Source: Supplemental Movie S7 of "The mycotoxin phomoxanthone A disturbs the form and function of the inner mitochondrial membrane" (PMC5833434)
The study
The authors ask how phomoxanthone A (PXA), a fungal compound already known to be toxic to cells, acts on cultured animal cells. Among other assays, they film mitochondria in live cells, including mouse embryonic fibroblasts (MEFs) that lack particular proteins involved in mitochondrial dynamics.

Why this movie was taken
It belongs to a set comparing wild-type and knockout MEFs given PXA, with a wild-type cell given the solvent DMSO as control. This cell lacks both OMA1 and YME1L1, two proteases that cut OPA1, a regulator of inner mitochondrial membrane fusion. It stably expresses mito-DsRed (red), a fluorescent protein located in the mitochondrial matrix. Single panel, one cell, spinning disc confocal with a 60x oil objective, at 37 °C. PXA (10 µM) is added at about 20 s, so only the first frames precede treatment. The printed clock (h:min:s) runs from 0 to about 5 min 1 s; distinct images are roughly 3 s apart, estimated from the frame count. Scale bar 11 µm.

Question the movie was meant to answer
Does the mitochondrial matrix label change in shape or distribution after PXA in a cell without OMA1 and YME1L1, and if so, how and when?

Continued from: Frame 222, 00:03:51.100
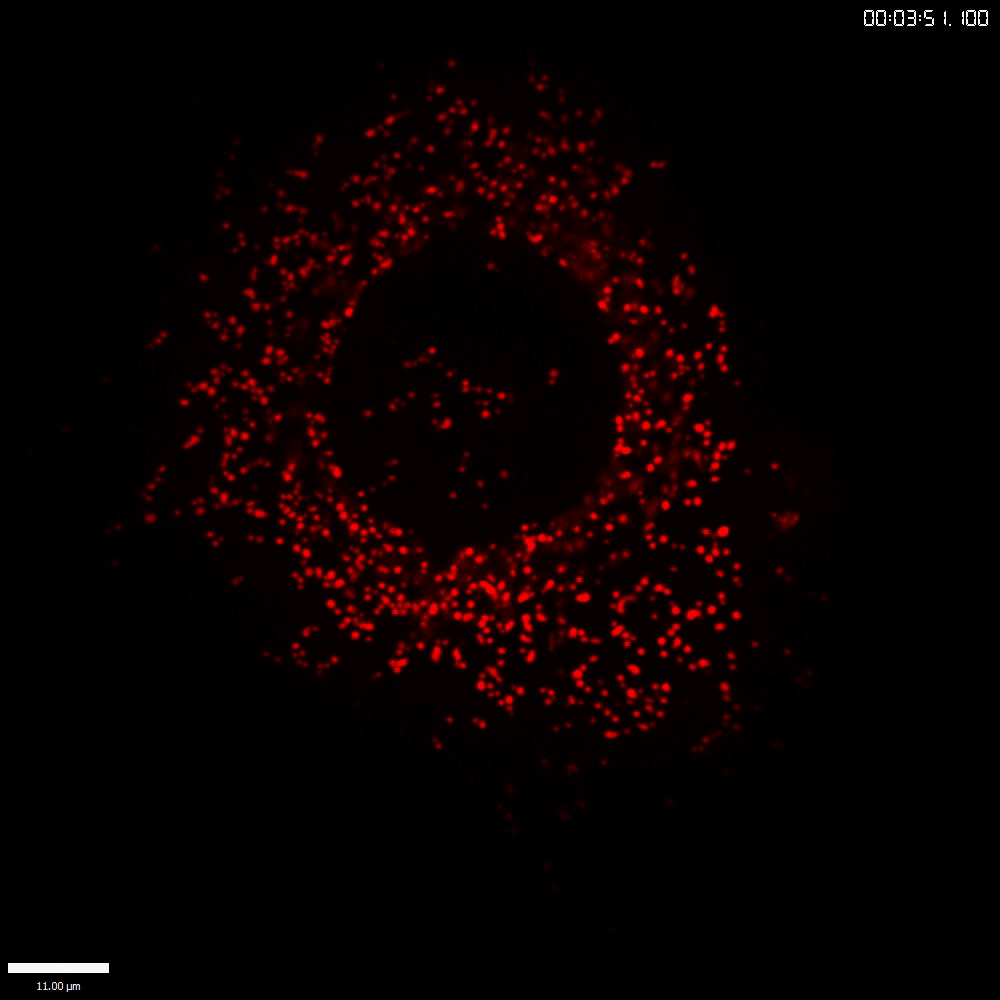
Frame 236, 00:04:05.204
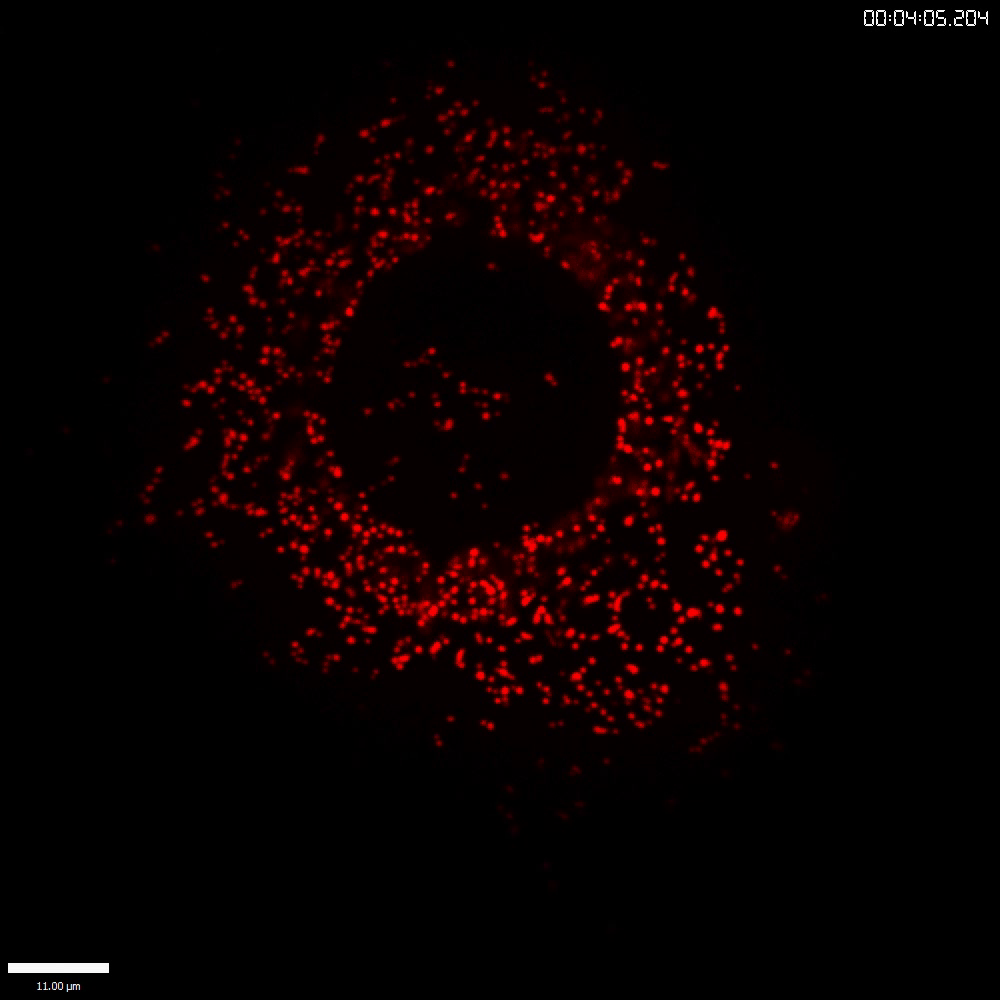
The mitochondria stay in the fragmented plateau about 225 s after the nominal PXA addition, with bead movement again exceeding any change in matrix shape. Two beads over the nucleus that were about 2 µm apart at 200 s now touch, with centres about 0.8 µm apart, and the pair swings from nearly upright to slanted. These are therefore probably separate mitochondria that have met rather than one pinched in the middle. Their signals stay distinguishable, so this contact has produced no visible matrix fusion. Other dots over the nucleus, including the partly joined curl, hold their places.

In the crowded cytoplasm below the nucleus, beads move apart and leave a clearer label-poor space, with the short curved mitochondrion along its nuclear side. That piece has been continuous since about 150 s, so it is a survivor rather than evidence of re-fusion. The hazy stretches along the nuclear rim persist without spreading through the cytoplasm, which favours out-of-focus mitochondria over matrix release. No network re-forms and no general swelling appears, so the PXA-associated fragmented state remains stable without OMA1 and YME1L1.

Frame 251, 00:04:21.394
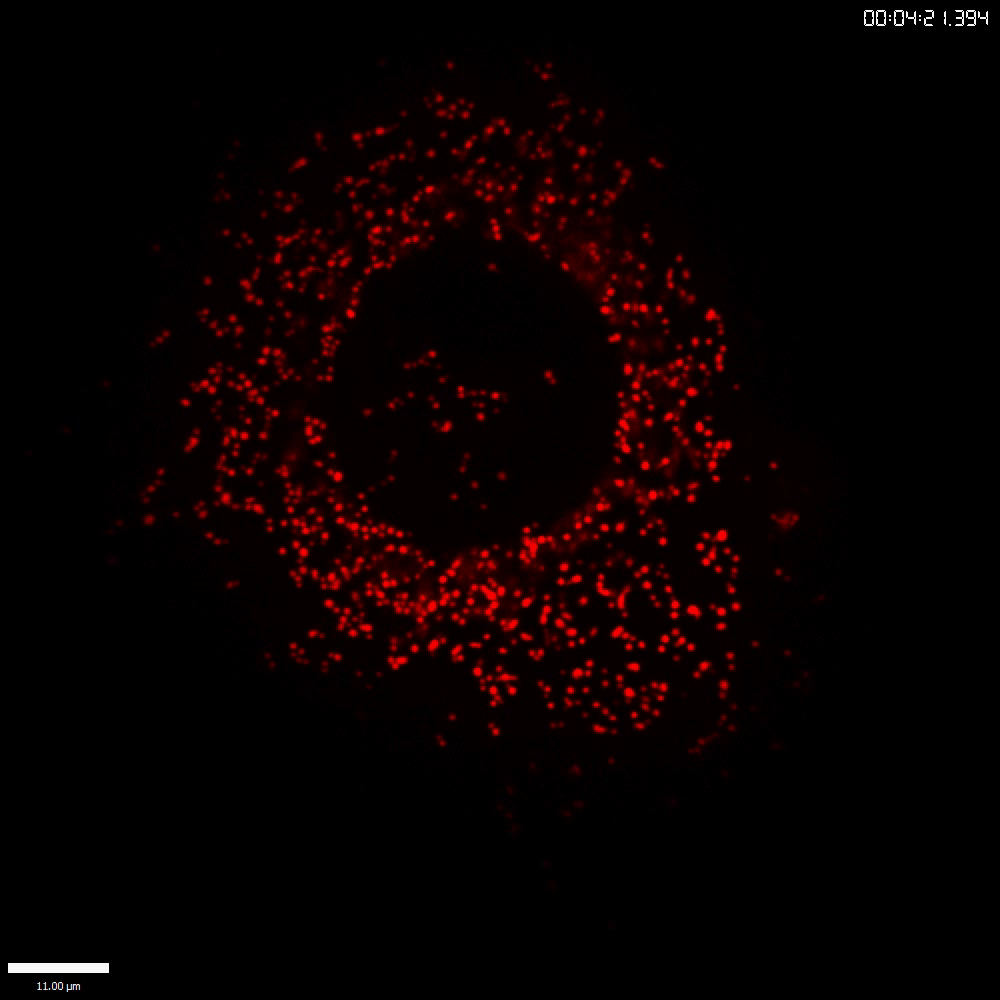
The mitochondria remain in the fragmented plateau about 240 s after the nominal PXA addition, with no further step in matrix shape. Beads in the crowded cytoplasm below the nucleus keep changing neighbours, and the label-poor space that opened there loses its clear outline as bordering beads shift separately. It was probably a passing gap between independently moving mitochondria rather than a stable structure. The short curved mitochondrion stays near its nuclear side as one continuous piece.

Over the nucleus, the touching pair stays together without merging and most dots move very little, so local confinement or attachment probably still limits them. Some beads just below the nucleus blur into haze while sharp ones persist nearby, which fits movement out of the section better than matrix release. Close contacts leave no lasting tubules, consistent with impaired fusion, although mito-DsRed alone cannot separate failed fusion from continued division.

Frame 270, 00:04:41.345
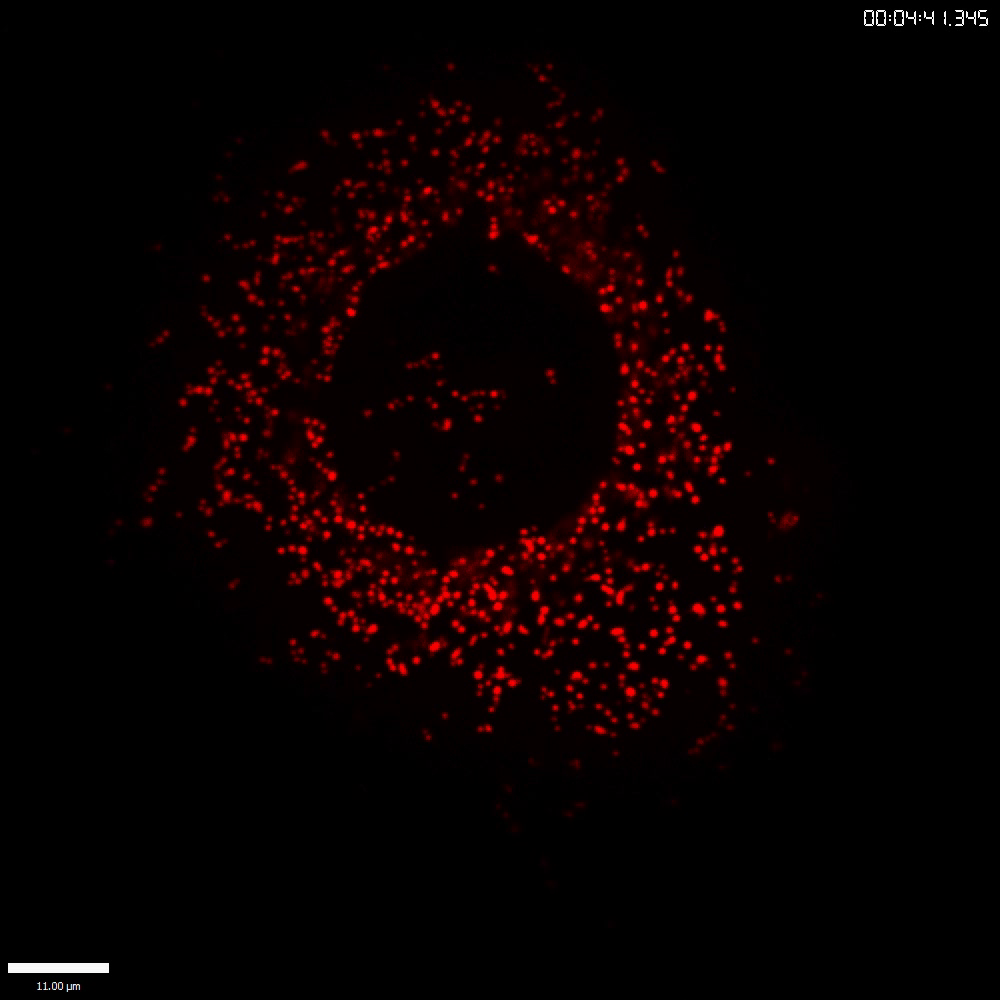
The mitochondria remain in the fragmented plateau about 260 s after the nominal PXA addition, and one of the few curved outlines persists. The short curved mitochondrion in the crowded cytoplasm below the nucleus is still continuous at 281 s, while neighbouring beads press close to it and make a Y-shaped outline. The beads have probably only come into contact with it, since no longer tubule grows from the meeting. Why this piece resists rounding cannot be told from the matrix label.

Along the nuclear rim facing the pocket, parts of the hazy stretch now resolve into sharp, separate beads, while haze persists farther along the rim. That supports mitochondria moving in and out of the section rather than losing their matrix. Over the nucleus, a second close pair swings further to a slant, the touching pair begins to show a clearer gap, and most other dots hold their places. Beads elsewhere still change neighbours without joining into tubules, and none visibly balloon, so the fragmented form remains stable without OMA1 and YME1L1.

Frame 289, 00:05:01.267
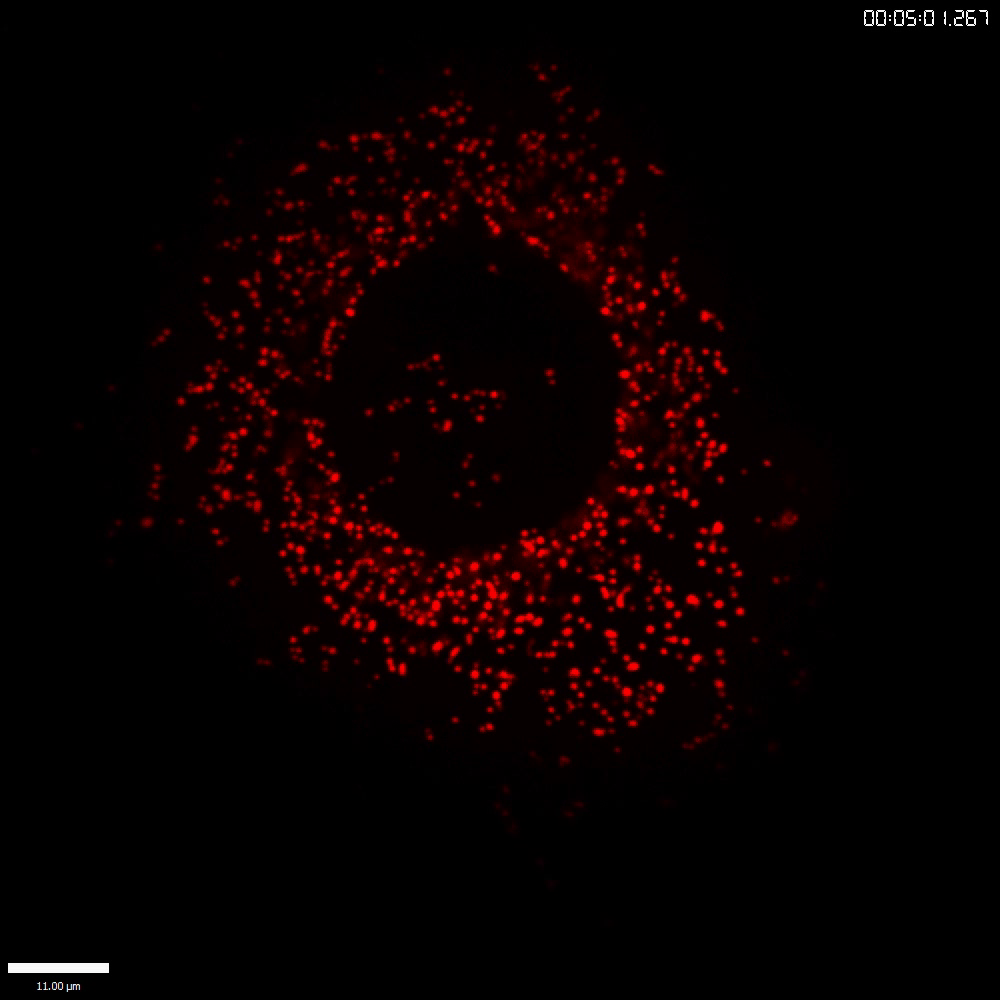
The mitochondria end the movie in the same fragmented plateau, about 280 s after the nominal PXA addition, with matrix shape essentially unchanged. Beads in the crowded cytoplasm below and beside the nucleus keep changing neighbours, and some line up in short rows without merging into tubules; the short curved mitochondrion is still there. More of the haze just below the nucleus resolves into sharp beads, again favouring movement through the section over matrix release. Over the nucleus, the touching pair edges apart to about 1.1 µm, so its contact did not end in fusion, and most dots stay in place.

Within this cell, the matrix began beading roughly 25–30 s after addition, was mostly rounded by about two minutes, and neither recovered nor ballooned. Neither OMA1 nor YME1L1 is therefore needed for this response. A direct disturbance of the inner membrane remains plausible, but mito-DsRed shows neither potential, OPA1 forms nor outer-membrane division. The companion solvent-treated wild-type cell stays tubular for five minutes, which supports PXA as the cause, although a solvent-treated cell of this genotype would be the closer control.

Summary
Mitochondrial tubules are kept by a balance of fusion and division; in mammalian cells, OMA1 and YME1L1 shift it by cutting OPA1. This fibroblast lacks both proteases, and mito-DsRed reports the shape of its matrix. Before PXA (0 to about 20 s), the matrix formed mostly continuous tubules, with rods and dots near the nucleus. These moved and bent without coordinated fragmentation, and the pattern still held at 45 s. By 51–55 s some long peripheral tubules had become beaded, while rods along the nuclear rim were still elongated. Far-side tubules followed by 72 s, and those over the nucleus and many rim rods by about 81–91 s, when the population was roughly halfway to its final shape. Many beads stayed along the former paths, so the matrix probably narrowed at many sites in place. By about 131–151 s most of it was in compact, rounded bodies. From then to 301 s beads shifted and some met without fusing, a late segment contracted near 195 s, and one short curved mitochondrion stayed unrounded. Tubules did not re-form, and the label stayed inside sharp bodies with no rise in diffuse signal.

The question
Yes: the matrix label changes from tubules to beads and then to separate rounded bodies, while its overall distribution around the nucleus is largely kept. The movie answers clearly whether, when (to about 5 s, the image spacing) and in what form this happens. Frames at 0 and 41 s show tubules, 55 s the uneven onset (beading began about 25–30 s after nominal addition), 91 s the half-complete spread, 151 s the largely fragmented state, and 215 and 301 s its persistence. In the companion movies a solvent-treated wild-type cell stays tubular for five minutes, and a PXA-treated wild-type cell fragments in the same way, which supports PXA as the cause. That wild-type cell was halfway about 30 s after addition, against about 70 s here, but with one cell each and approximate addition times this is not a firm difference. The mechanism is answered only partly: neither protease is required, but other OPA1 changes, membrane potential and outer-membrane division are not shown.

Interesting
1. Tubules constricted at several sites within about 20 s, leaving aligned beads (72–91 s). This could be pearling from altered inner-membrane tension or ion balance rather than ordinary single-site division. The companion DRP1-knockout cell also beads along its tubules after PXA, so DRP1 is probably not needed for the beading. In neurons, calcium-driven constriction of the inner compartment also occurs without DRP1, but long OPA1 restrains it [PMC5472732]; here it happens although OPA1 should be long. Light exposure can bead fibroblast mitochondria stained with red dyes when fission is restricted [PMC11853634], though the solvent control argues against it. The pattern is clear; the mechanism is a guess. Test: film matrix and outer-membrane markers together, and change osmolarity or calcium.

2. Mitochondria in one cell responded at different times, from about 51 s to a segment that contracted near 195 s, and one curved piece never rounded. Local drug entry, or differences in potential or cristae, could set the delay. I am fairly sure of the staggering. Test: volumetric imaging with a potential dye, relating each mitochondrion's starting potential to its onset.

3. Beads do not widen after they form: their typical apparent width stays near 0.67–0.69 µm from about 95 to 301 s, while they brighten until about 200 s and the cell's total signal changes little. Matrix draining into the beads fits this better than swelling, but the width is near the optical limit, so small changes could be missed. Test: measure volumes in z-stacks over longer times, with an osmotic or permeability-transition inhibitor control.

